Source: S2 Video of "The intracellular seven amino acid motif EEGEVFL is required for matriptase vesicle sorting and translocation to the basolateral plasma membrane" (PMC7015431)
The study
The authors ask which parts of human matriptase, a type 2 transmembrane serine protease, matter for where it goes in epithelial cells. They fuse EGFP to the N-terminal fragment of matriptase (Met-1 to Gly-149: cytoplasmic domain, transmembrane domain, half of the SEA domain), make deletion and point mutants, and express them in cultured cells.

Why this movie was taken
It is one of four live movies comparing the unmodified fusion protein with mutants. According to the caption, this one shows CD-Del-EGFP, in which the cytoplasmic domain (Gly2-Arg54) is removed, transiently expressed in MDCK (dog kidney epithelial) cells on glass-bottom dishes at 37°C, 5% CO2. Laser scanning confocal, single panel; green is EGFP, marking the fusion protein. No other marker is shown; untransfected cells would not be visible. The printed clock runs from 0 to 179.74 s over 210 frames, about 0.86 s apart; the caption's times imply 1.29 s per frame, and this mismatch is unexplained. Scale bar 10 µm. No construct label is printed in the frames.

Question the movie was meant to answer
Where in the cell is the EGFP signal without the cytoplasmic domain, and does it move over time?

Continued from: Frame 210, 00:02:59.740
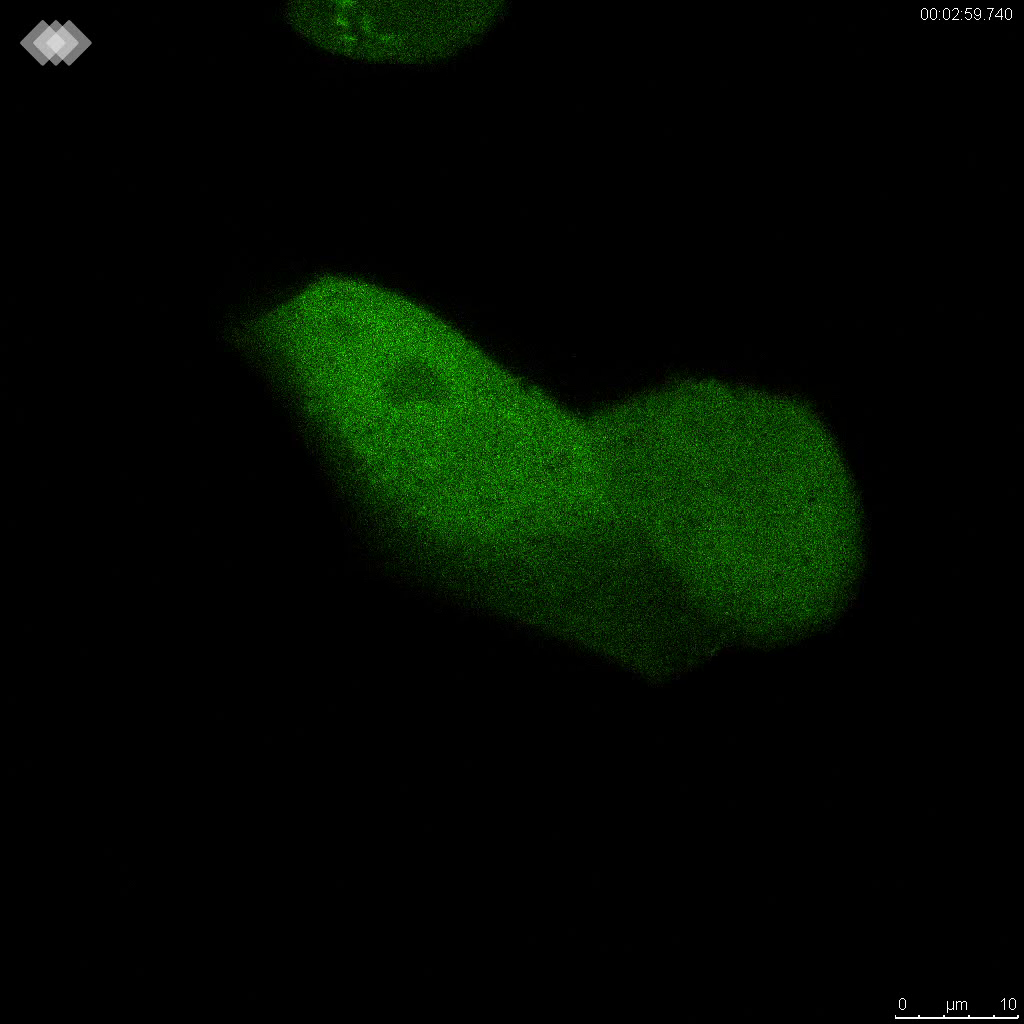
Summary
Matriptase normally enters the ER membrane by its transmembrane segment and is known to reach mainly the basolateral surface of polarized epithelia. Here the tail-less fusion's EGFP instead fills the cell bodies for the whole 180 s, with no outer-membrane rim or contact enrichment. It also fills the nuclei, which surround nucleolus-like bodies and are about 10-20% brighter than the cytoplasm in most frames (0 s, 132 s). This suggests much of the EGFP is soluble, probably because it never entered the ER or returned from it.

A minor pool lies beside the nuclei as specks and short curved streaks: in the elongated cell a 4 µm streak from about 71 to 87 s, in the neighbour a 3 µm streak near 118 s, and in the third cell a ring-like element around a dark core from about 144 to 172 s. Their pattern changes over ten seconds or more, and none can be followed to the edge. The focal plane drifts one way until about 95 s, then reverses, passes its starting depth at about 145-150 s and keeps going. That explains the fading and return of the nucleolus-like bodies and of the third cell's specks, and probably the dimming of the elongated cell's lower flank to about a third by the end.

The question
The movie answers the first part well and the second partly. Without the cytoplasmic domain, most EGFP is diffuse in cytoplasm and nucleus, with a few specks and streaks beside the nucleus or just inside the cell edge. The frames at 0 and 132 s show the diffuse pool best; 76 and 119 s show the juxtanuclear streaks, and 153 s the third cell's ring. I see slow local change but no directed transport; focus drift, weak contrast and the lack of organelle or membrane markers limit that conclusion, and a constant diffuse pool may still be mobile.

This movie alone cannot attribute the pattern to loss of the domain, but its companions help. In S1, the unmodified fusion makes a sharp outer-membrane rim about twice as bright as the cell just inside it, and many bright vesicles, some moving by several microns. In S3 and S4, the point mutant and the 33-39 deletion outline the nuclear envelope and an ER-like network around darker nuclei. Only this construct fills the nucleus evenly. Each movie shows only a few cells.

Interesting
First, EGFP is slightly brighter in nucleus than cytoplasm. It could be free EGFP, a cleaved fragment, uninserted fusion, or a product translated from a later methionine without the anchor; I am fairly confident it is soluble, but not which. A nuclear dye, bleaching recovery, and anti-GFP blots of membrane and soluble fractions would separate these.

Second, a small pool persists as juxtanuclear specks, streaks and a ring. It could be fusion that did insert and reached Golgi or endosomes, or aggregates; the elongated, curved and lasting shapes make my confidence in membranes moderate. Golgi, endosome and lysosome markers, imaged as fast z-stacks, would test this and remove the focus problem.

Third, a faint rim around a dark interior lies at the border of the field, apart from the three cells. It emerges from about 50 s, is brightest near 95 s and is almost gone by 132 s, following the focus drift, so it sits at one depth. It could be a bleb, or a weakly expressing cell with peripheral signal, which would matter for surface delivery. I am very unsure; a wider field with a membrane dye would tell.

